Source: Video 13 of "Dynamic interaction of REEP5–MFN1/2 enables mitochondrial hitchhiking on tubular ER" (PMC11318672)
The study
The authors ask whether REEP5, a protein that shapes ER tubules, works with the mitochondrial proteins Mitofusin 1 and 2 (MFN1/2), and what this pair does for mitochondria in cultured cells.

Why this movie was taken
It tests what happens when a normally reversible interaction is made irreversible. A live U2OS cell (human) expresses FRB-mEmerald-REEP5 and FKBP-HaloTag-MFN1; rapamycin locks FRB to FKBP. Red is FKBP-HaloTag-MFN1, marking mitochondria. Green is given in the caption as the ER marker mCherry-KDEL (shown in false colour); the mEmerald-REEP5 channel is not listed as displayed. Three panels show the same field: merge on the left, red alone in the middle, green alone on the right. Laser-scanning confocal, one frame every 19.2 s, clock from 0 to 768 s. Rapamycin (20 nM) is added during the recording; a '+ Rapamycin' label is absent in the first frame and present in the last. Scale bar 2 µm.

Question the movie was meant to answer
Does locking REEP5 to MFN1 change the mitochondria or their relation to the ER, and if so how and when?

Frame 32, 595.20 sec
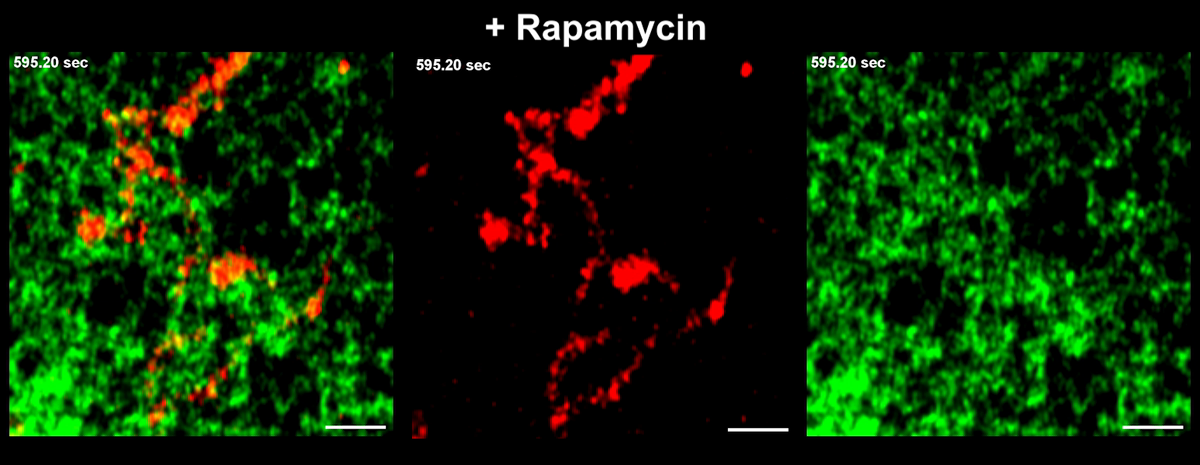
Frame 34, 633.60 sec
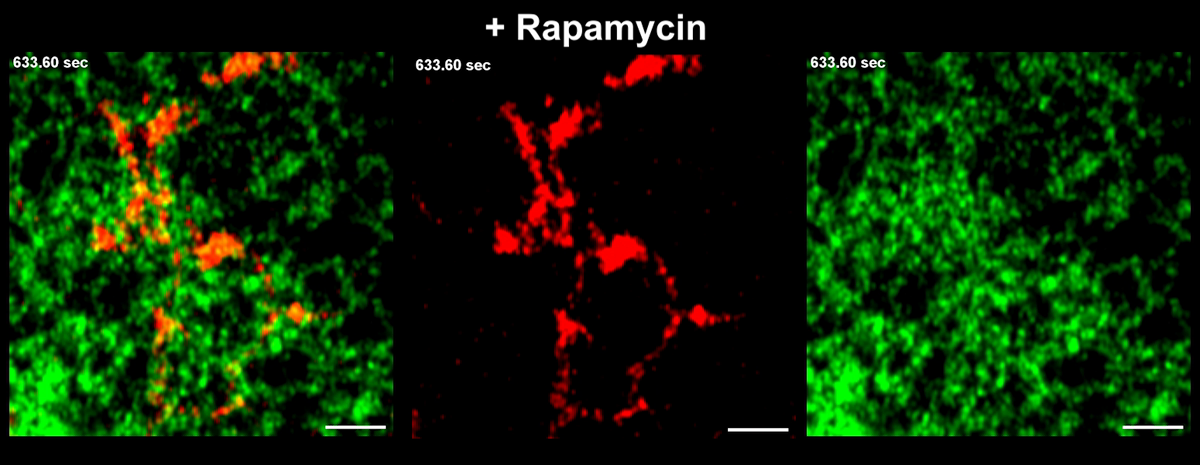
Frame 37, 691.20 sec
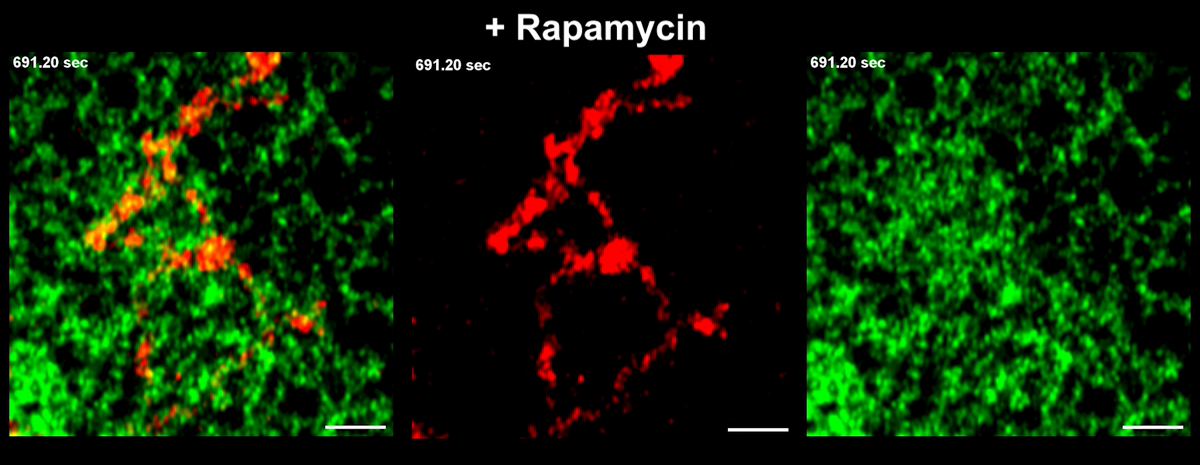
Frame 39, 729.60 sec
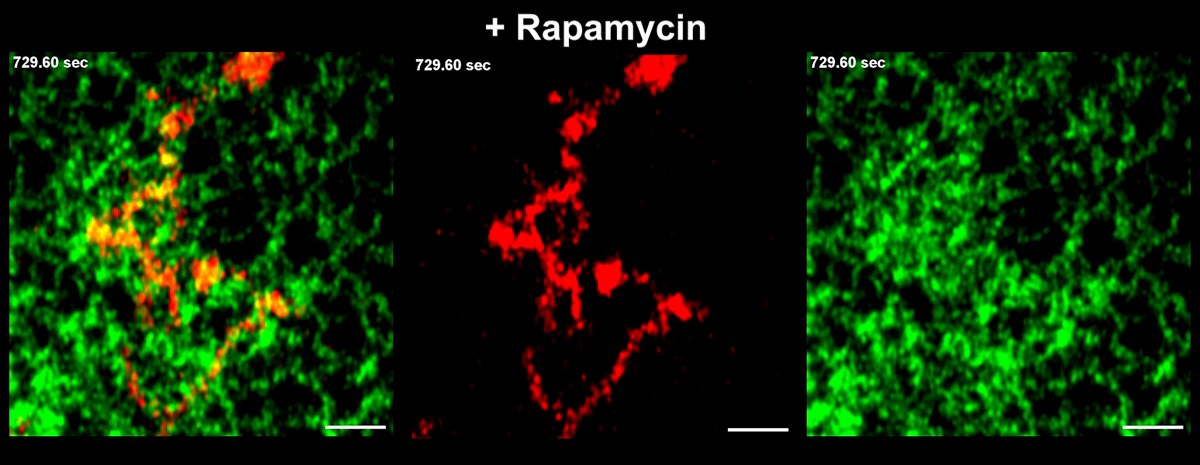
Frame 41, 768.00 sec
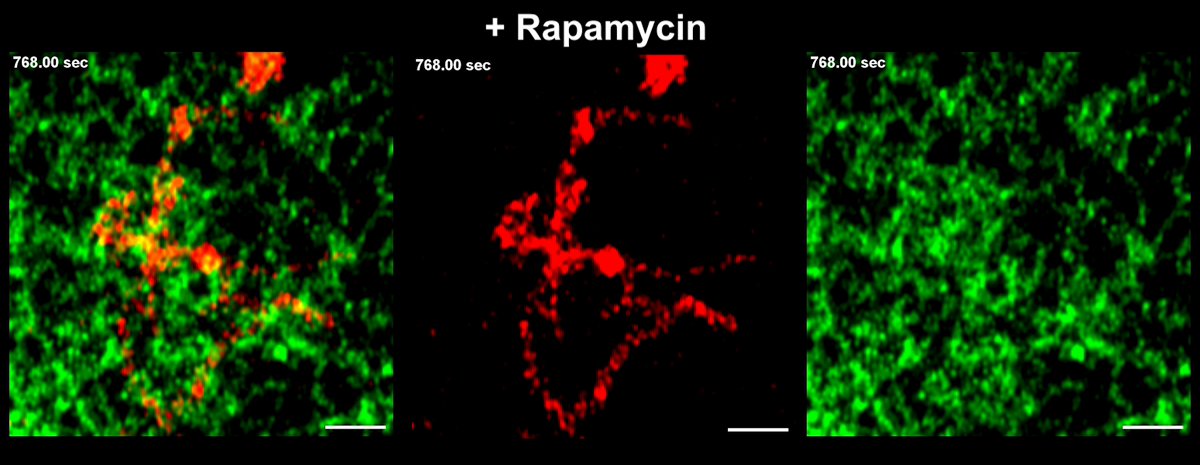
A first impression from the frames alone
Vertices of the net hold position while the strands between them turn over. Seen: from 614 s to 768 s the bulb, and from 633 s the knot, stay within roughly half a micrometre of where they were (my estimate by eye from the contact sheets). Over the same period the ring opens at its upper left, its sides fade and refill, and the knot swaps partners. Before this the knot had folded, stretched into a rod and shifted by more than that. Inference: the net may be a few anchored nodes plus a changing set of threads between them. Locking would then immobilise nodes rather than whole mitochondria, which would explain why the layout recurs. Nodes could sit where REEP5-MFN1 links are densest, at ER three-way junctions, or at cytoskeletal anchors.

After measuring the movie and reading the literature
Mitochondrial clumps stay put, before and after locking
In one cell, two thick mitochondrial clumps stay near where they started while thin threads come and go, but both were there in the first frame and neither was shown to become steadier once the net formed, so the movie does not show that locking REEP5 to MFN1 pins the corners of a net.

The first reader saw that, late in the movie, the corners of a mitochondrial net hold still while the threads between them change, and proposed that locking REEP5 to MFN1 freezes nodes. The decisive tests cannot be run: REEP5 is not shown, only two frames precede the rapamycin label, and no cell lacks the lock. The tests that can be run mostly go against the idea.

What is seen, in one cell: the knot stays within 0.5 µm of its 633 s position in five of seven later frames, straying to 0.92 and 0.65 µm. Thin threads do turn over, with 44% of midline still covered after 19 s and 25% after 77 s. The second vertex, the bulb, holds until 710 s and then shifts 0.8-0.9 µm to either side, though its identity at 749 s is uncertain. So one of two named vertices fits. Drift is negligible.

The knot is a clump already present in frame 1; its first and last positions differ by 0.33 µm. Its spread is 0.33 µm at the start, 0.58 µm while it folds and stretches, and 0.30-0.31 µm at the end. The late fall favours the reader; the equally low start does not. The left clump is also steady throughout.

Much of the contrast is girth. Converting retention to the rigid shift that would cause it, thick and thin parts move alike over 19 s in the net: 0.38 µm (0.33-0.44) and 0.33 µm (0.28-0.44), as in the first nine frames (0.36 and 0.36). Over 77 s the late point estimates, 0.56 and 0.71 µm, lean the reader's way, but the intervals overlap. In the one testable companion, V14, thick parts do not slow (0.48, 0.49, 0.52 µm); its overall retention rises for both classes while its mask grows. The two unlocked cells in V7 also keep thick parts better than thin, but are a loose control, and in one of them thick midlines shift slightly more.

The simplest account, inferred at about 0.75, is ordinary behaviour: bulky bodies that move little and thin tubules that extend, retract and fuse, as described in PMC7478960. What holds the bodies or moves these threads is untested. KDEL brightens over both clumps and strands after the label, so it does not single out nodes.

The paper reports more MFN-REEP5 overlap and infers anchoring with hyperfusion. Fig. S2 H shows this field without remarking on nodes, and Figs. 3, 4, 5 and the S2 source data add no node measurement. Slow settling of one clump remains possible but is unproven.

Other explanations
1. Locking immobilises nodes (first reader), about 0.07. For: knot steadier after f25; lag-4 point estimate. Against: equally steady in f1-9; no girth-corrected difference at lag 1; bulb shifts; 0 of 1 in V14. REEP5 not displayed; cause untestable here.
2. Clumps held by cytoskeleton, crowding or another rapamycin-independent attachment, about 0.3 as cause of their steadiness (compatible with the best explanation). For: positions kept from f1. Untested: no marker or drug.
3. Clumps are self-tethered mitochondria due to expressed MFN1, about 0.3 (compatible). For: present at t=0; a mutant mitofusin makes stable clusters (PMC9568670). Against: authors state ectopic MFN2 is about 20% of endogenous, though not for this FKBP-MFN1.
4. Nodes sit where ER is dense, about 0.1. KDEL over local surround: thick 1.36 (f1-3), 1.57 (f4-9), 1.50 (f33-41); thin 1.08, 1.28, 1.31. So it rises after the label for both classes and is not specific to clumps; the baseline is 3 frames, and bleed-through and thickness are not excluded.
5. Artefact: drift and splice excluded; focus changes may explain some strand fading, not excluded.

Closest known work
Nearest: PMC7478960 (opened), KIF5B-driven mitochondrial dynamic tubulation. Same: thin tubules rapidly extend and retract from mitochondria, start at ER contacts and fuse into a peripheral network. Differs: no REEP5-MFN1 lock; body position against tubule position not measured in the passages read. Left as new: nothing demonstrated; only the untested idea of slow settling of a clump.
PMC11318672 (source, opened): same movie; anchoring and hyperfusion inferred for the network, not nodes.
PMC10184899 MitoTNT (opened): tracks terminal, branching and bulk nodes; motion diffusive and correlated along branches. No tether, other cells.
PMC9568670 (opened): mutant mitofusin gives stable perinuclear clusters resisting nocodazole; no ER lock.
PMC10998583 (title/abstract only): thin tails pulled from mitochondrial bodies.
No paper on node immobilisation by an induced ER-mitochondria linker turned up in searches 25-31.

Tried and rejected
Drift and splicing: rejected. V14 as a replicate: no fall in thick-part movement. KDEL as anchor evidence: rises for strands as well as clumps, so not node-specific. My earlier reading that the left clump loosened late: dropped, it was a tracker hop; a fixed window shows it steady. My earlier count of 'six of eight' frames for the knot included the reference frame; it is 5 of 7. Figure and movie scale bars agree within about 15% by eye.

